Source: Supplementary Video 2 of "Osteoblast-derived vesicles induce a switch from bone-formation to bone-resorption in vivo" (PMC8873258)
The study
The authors ask how bone-forming osteoblasts communicate with each other and with bone-resorbing osteoclasts, and whether extracellular vesicles play a part. They image the skull bone of living reporter mice and cells in culture.

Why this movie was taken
It is part of the basic description of osteoblasts in culture, to go with imaging in the living mouse. Primary osteoblasts were grown from bone marrow of Col2.3-ECFP mice for 10-14 days in osteogenic medium. In this line a type I collagen promoter fragment drives ECFP (cyan) in mature osteoblasts but not in immature ones; cyan therefore marks mature osteoblasts and any vesicles derived from them. Cells with no ECFP are not visible. No treatment is described for this movie. Single panel, confocal time-lapse, cyan on black; the printed clock runs from 0 to 48 min. About 24 distinct images in the file, so roughly 2 min apart (inferred). Playback 600×. Scale bar 10 µm.

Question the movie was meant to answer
How do mature osteoblasts in culture, and any small ECFP-positive objects near them, behave over time?

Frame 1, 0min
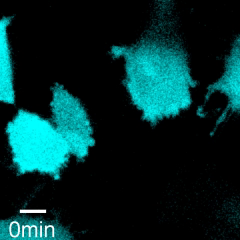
Mature osteoblasts build bone by secreting type I collagen-rich matrix, which later mineralises. Here bone marrow stromal progenitors have been driven along that path for 10-14 days, and those that have activated the Col2.3 promoter fragment fill with ECFP. Immature neighbours are probably present in the dark gaps but stay invisible. Because ECFP appears to fill the cell body, it should also report thin processes and any membrane-bound fragment that carries cytoplasm away. The movie asks whether such vesicles appear, and how they and their parent cells move.

At the start, several mature osteoblasts, about 20-30 µm across, lie separately or in contact. Their ECFP content differs: one cell is near saturation while the neighbour pressed against it is much dimmer, probably reflecting different promoter activity or maturity, though cell thickness and focal depth also contribute. Small lobes and knobs roughen their margins, suggesting actin-driven ruffling or blebbing, which only later frames can confirm. The central osteoblast carries a knobbed extension on one flank, and the cell beside it sends out thin, branched processes, one ending in a swelling. These could be exploratory protrusions, retraction fibres or sites of future shedding. No clearly detached ECFP-positive vesicle is evident yet.

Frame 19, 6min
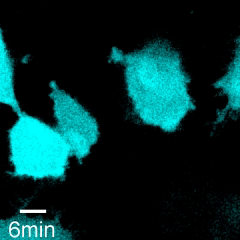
Within minutes the mature osteoblasts are remodelling their edges, so the earlier lobes were dynamic protrusions rather than fixed outlines. The central cell's far margin changes from many small lobes to two broad ones by 3 min, then to a single rounded one. Its faint tail shortens toward the body, although a focus shift could contribute. Actin turnover and myosin contraction probably drive this, but neither is labelled.

Contact and withdrawal occur side by side. A thin bridge between the left-edge osteoblast and the brightest cell becomes clear by 3 min and thickens by 6 min; whether their cytoplasms join is unresolved. Meanwhile the opposite cell's hooked process curls, then largely withdraws, and its second process fades into fragments.

The central cell's knob changes shape but stays attached. A separate ECFP-positive body, about 3 µm long, now lies beside the left-edge cell: a candidate shed vesicle, or a protrusion tip connected outside the focal plane. No release was seen.

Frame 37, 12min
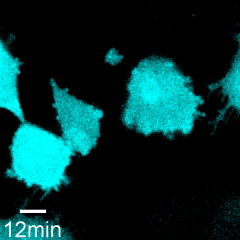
The central osteoblast has now left a piece of itself behind. Its knob, joined by a broad neck at 6 min, hangs by a faint strand at 9 min and stands clear at 12 min as an ECFP-positive body about 6-7 µm across. The fragment barely moves while the parent's flank and perinuclear region shift several micrometres away and its opposite margin spreads into many small lobes. This suggests an adherent knob was stretched and severed as the cell body pulled away, probably by myosin contraction, rather than actively expelled. The parent stays bright and spread, which argues against apoptotic fragmentation. The body is far larger than an exosome, and an unseen tether remains possible.

The small body beside the left-edge cell now looks less like a vesicle: at 9 min that cell's process reaches its position, then shortens, so it was probably a protrusion tip. The brightest osteoblast also advances a spiky margin away from its bridge, which persists.

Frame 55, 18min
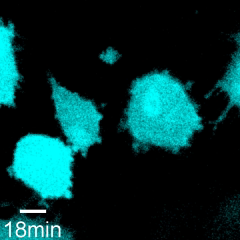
The mature osteoblasts are now migrating as well as ruffling, and they move apart. The central cell's trailing margin, perinuclear region and front all shift about 4-6 µm away from its fragment, so this is translocation of the whole cell. The fragment drifts only 1-2 µm the other way. The widening gap with no visible strand strengthens the case for complete severance. Its outline keeps changing between ragged and rounded, so it may retain some active actin cortex, though focus could contribute.

A second knob is taking shape on the central cell's trailing flank, on the side facing the process-bearing neighbour. It begins as a small bump of the margin at 12-15 min. By 18 min the margin has slid away while the bump has hardly moved, leaving it joined at its base, much as the first knob was.

The bridge to the brightest osteoblast parts by 15 min. The left-edge cell's tapered corner blunts and the brightest cell's margin rounds back as that cell advances on its far side, as expected if the bridge was under tension. No ECFP-positive piece remains between them, so separation need not yield a fragment.

The central cell briefly touches its neighbour's process at 15 min, then separates. Small bodies beside the left-edge cell at 15 min are gone by 18 min, so they were probably protrusion tips.

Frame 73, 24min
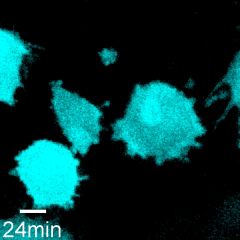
The central osteoblast leaves behind a second, smaller fragment by the same route as the first. The knob still joined to its trailing flank at 18 min is separated by a gap at 21 min. By 24 min the ECFP-positive body, about 3 µm across, sits in nearly the same place while the cell's trailing margin has moved about 4 µm away since 18 min. This again looks like retraction from an adherent tip, not ejection. Because the body occupies the place where the central cell's own margin carried its knob, that cell is the likely parent rather than the process-bearing neighbour. A tether outside the focal plane remains possible.

The first fragment persists and changes outline with little net travel. Meanwhile the parent pushes lobes forward and toward the dim cell, without clear contact. The dim cell raises a small knob on a thin stalk from the corner facing the central cell, clearest at 24 min. The brightest osteoblast shifts 2-3 µm and grows a thin, filopodium-like spike, and its long-standing contact with the dim cell shrinks to a small corner. The left-edge cell extends a corner with fine fibres, so protrusion continues throughout the group.

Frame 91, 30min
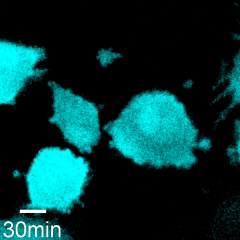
The brightest osteoblast now seems to be leaving a fragment by the same retraction route, so this is not peculiar to the central cell. The knob on its flank at 24 min stands apart at 27 min as an ECFP-positive body about 3 µm across. By 30 min the body has moved only 1-2 µm while the cell's flank has withdrawn about 3 µm. A faint strand still spans the gap, so it is probably tethered.

The same cell also peels away from the dim osteoblast it had been pressed against since the start. The contact is a thin corner at 27 min, and by 30 min a narrow gap runs along almost all of it. The dim cell's small stalked knob, nearly detached at 27 min, shrinks to a faint remnant by 30 min, so it is being withdrawn rather than shed.

The central osteoblast moves another 3-4 µm from its two earlier fragments, which stay nearly in place, strengthening the case that both are free. Near the process-bearing neighbour, it extends a thin branched process at 27 min that becomes a necked knob about 5 µm across by 30 min. This resembles the first fragment's precursor but is still attached. The first fragment grows a pointed arm, probably from residual actin activity.

The left-edge cell's fine fibres give way to a broad corner, as if filopodia preceded lamellar advance.

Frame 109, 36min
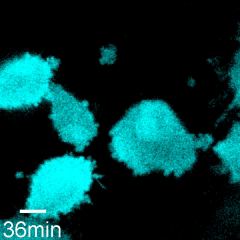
The left-edge osteoblast now makes contact with the dim osteoblast, apparently in two steps. As it advances, one or two thin strands span the gap at 33 min, and by 36 min a broad junction replaces them. Filopodia-like probes probably touch first and membrane then spreads along them, with adhesion by cadherins a possibility. The abrupt drop in ECFP across the junction gives no sign of cytoplasmic mixing, though gap junctions would be too narrow to pass ECFP. The advancing cell's upper margin draws in, leaving a knob about 4-5 µm across that is still attached. The dim cell has meanwhile lost the last of its own stalked knob, with no fragment left.

A fourth ECFP-positive body, about 3-4 µm across, appears at 33 min beyond the tips of the process-bearing neighbour and is dimmer and smaller at 36 min. It may be a process tip brought into the focal plane or left as that cell withdraws; its detachment was not seen.

The central osteoblast's knob nearly pinches off at 33 min, then is broadly joined again at 36 min, so a narrow neck need not lead to shedding. A further osteoblast, newly entering the field, advances a pointed process about 5 µm to face it.

The two central-cell fragments persist nearly in place while the parent moves another 3-4 µm. The brightest osteoblast's body is joined to its cell by a thin strand at 33 min. By 36 min a small spur on the flank still points at it, but the gap has widened to about 3 µm and the strand is almost gone, so this tether is probably failing.

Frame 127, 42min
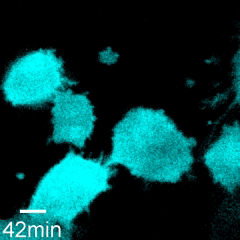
The brightest osteoblast now makes contact with the central cell, again with fine probes preceding broader membrane. Its spikes at 36 min give way to a lobe by 39 min, and by 42 min its front has advanced about 6 µm. A narrow bridge then joins it to a corner the central cell has drawn toward it, with fine filopodium-like strands alongside. Rac- and Arp2/3-driven protrusion probably follows the filopodia. The sharp ECFP step argues against bulk cytoplasmic mixing, but fusion or gap-junction coupling cannot be judged. The brightest and dim cells also reach for each other again: the dim cell draws out a necked tip at 39 min, and faint strands cross the gap.

The central cell's necked knob shrinks to a bump and leaves no fragment, so such knobs can be recovered as well as shed. The left-edge cell's knob is likewise absorbed as it advances, while the dim cell shortens but keeps contact.

The brightest cell's small body stays put as the gap to its flank widens from roughly 3 to 8 µm with no visible strand, so it now appears free. Both central-cell fragments also remain nearly in place, as does the small body near the process-bearing neighbour.

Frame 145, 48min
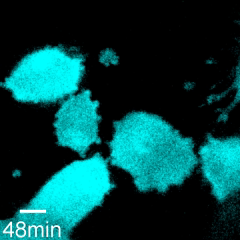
The osteoblast contacts form and yield within minutes. The bridge between the brightest osteoblast and the central cell parts by 45 min without leaving a fragment, and by 48 min the two touch again at a narrow point. The left-edge cell still broadly abuts the dim cell at 45 min, but by 48 min narrow gaps crossed by faint strands have opened along parts of that junction, which stays joined in between. On its other side the central cell gains a new neighbour: a thin strand joins it to the osteoblast that entered the field at 45 min, and by 48 min their margins meet. This suggests weak adhesions that yield to traction rather than stable junctions or fusion, though contacts this fine are near the limit of resolution.

The left-edge cell's front surges about 8 µm while its rear draws into a point, probably because protrusion outpaces detachment of rear adhesions. That front now lies about 6 µm from the first fragment, but no uptake is seen.

Both central-cell fragments stay nearly in place; the brightest cell's body drifts 1-2 µm farther away, and the small body near the process-bearing neighbour remains. The three fragments traced to a parent have persisted for roughly 20-36 min, consistent with sealed, ECFP-retaining remnants of motile cells, though their later fate and any signalling role remain unknown.

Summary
Col2.3-ECFP marks mature osteoblasts and any cytoplasm they leave behind. Here these cells are motile. They ruffle from the start, then translocate: the central cell moves about 25-30 µm in 48 min, while the dim cell stays within about 3 µm. Protrusion, adhesion and contraction probably drive this, though none is labelled.

As cells move, some knobs stay behind and separate. The central cell leaves a 6-7 µm fragment by 12 min and a 3 µm one by 21 min. The brightest cell leaves another 3 µm body, standing apart at 27 min but strand-linked until about 33 min and clearly free by 39-42 min. A fourth body, of unseen origin, appears near the process-bearing cell at 33 min. All persist to 48 min with little drift. Other knobs are recovered, including the dim cell's by 33 min and the central cell's at 42 min.

Contacts form and yield. The left-edge and brightest cells' bridge parts by 15 min. The brightest and dim cells, pressed together at the start, peel apart by about 30 min. The left-edge cell meets the dim cell at 36 min and has partly separated by 48 min. The brightest and central cells join at 42 min, part by 45 min and touch again at 48 min.

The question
The movie answers partly. Mature osteoblasts migrate, reshape within minutes and make brief contacts. ECFP-positive bodies appear beside them by retraction and severance: compare the attached knob at 0 min with the free body at 12 min, the flank bump at 15 min with the body at 21 min, and the flank knob at 24 min with the separate body at 48 min. Once left, the first changes outline and none travels far; no visible cell takes one up.

Images are 3 min apart, so severance itself is not resolved, and unseen tethers cannot be fully excluded. Bodies of 3-7 µm are far larger than exosomes, and smaller vesicles may be unresolved. Migrasomes, vesicles left on retraction fibres, measure about 0.5-3 µm but need hours to develop [PMC11473597]; the 3 µm bodies reach that size, yet they come from knobs already formed within minutes. Membrane sealing, cargo, signalling, and uptake by unlabelled cells remain untested.

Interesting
First, shedding seems to depend on whether a knob's adhesion outlasts the cell's pull. The three traced fragments came from flanks that were withdrawing. The stalked knob of the nearly stationary dim cell was recovered, as was the central cell's later knob, which faced a neighbour. Confidence is moderate, given few events. Imaging paxillin and membrane, with and without myosin inhibition, would test it.

Second, the first fragment keeps changing outline for 36 min, including a pointed arm at 30 min, while its area and ECFP stay nearly constant. It may be an anucleate cytoplast with working actin rather than a passive vesicle. Confidence is low to moderate, because focus and noise also alter its edge. LifeAct, a nuclear dye, a membrane-integrity dye and z-stacks would help.

Third, motility differs among Col2.3-positive cells: the dim osteoblast hardly travels while the margins of brighter neighbours move roughly 20-30 µm. Maturity or adhesion might set this, but one dim cell, itself touched by neighbours, cannot show a link to ECFP level. Confidence is low. Tracking many cells, then staining for osteocalcin and focal adhesions, would test it.

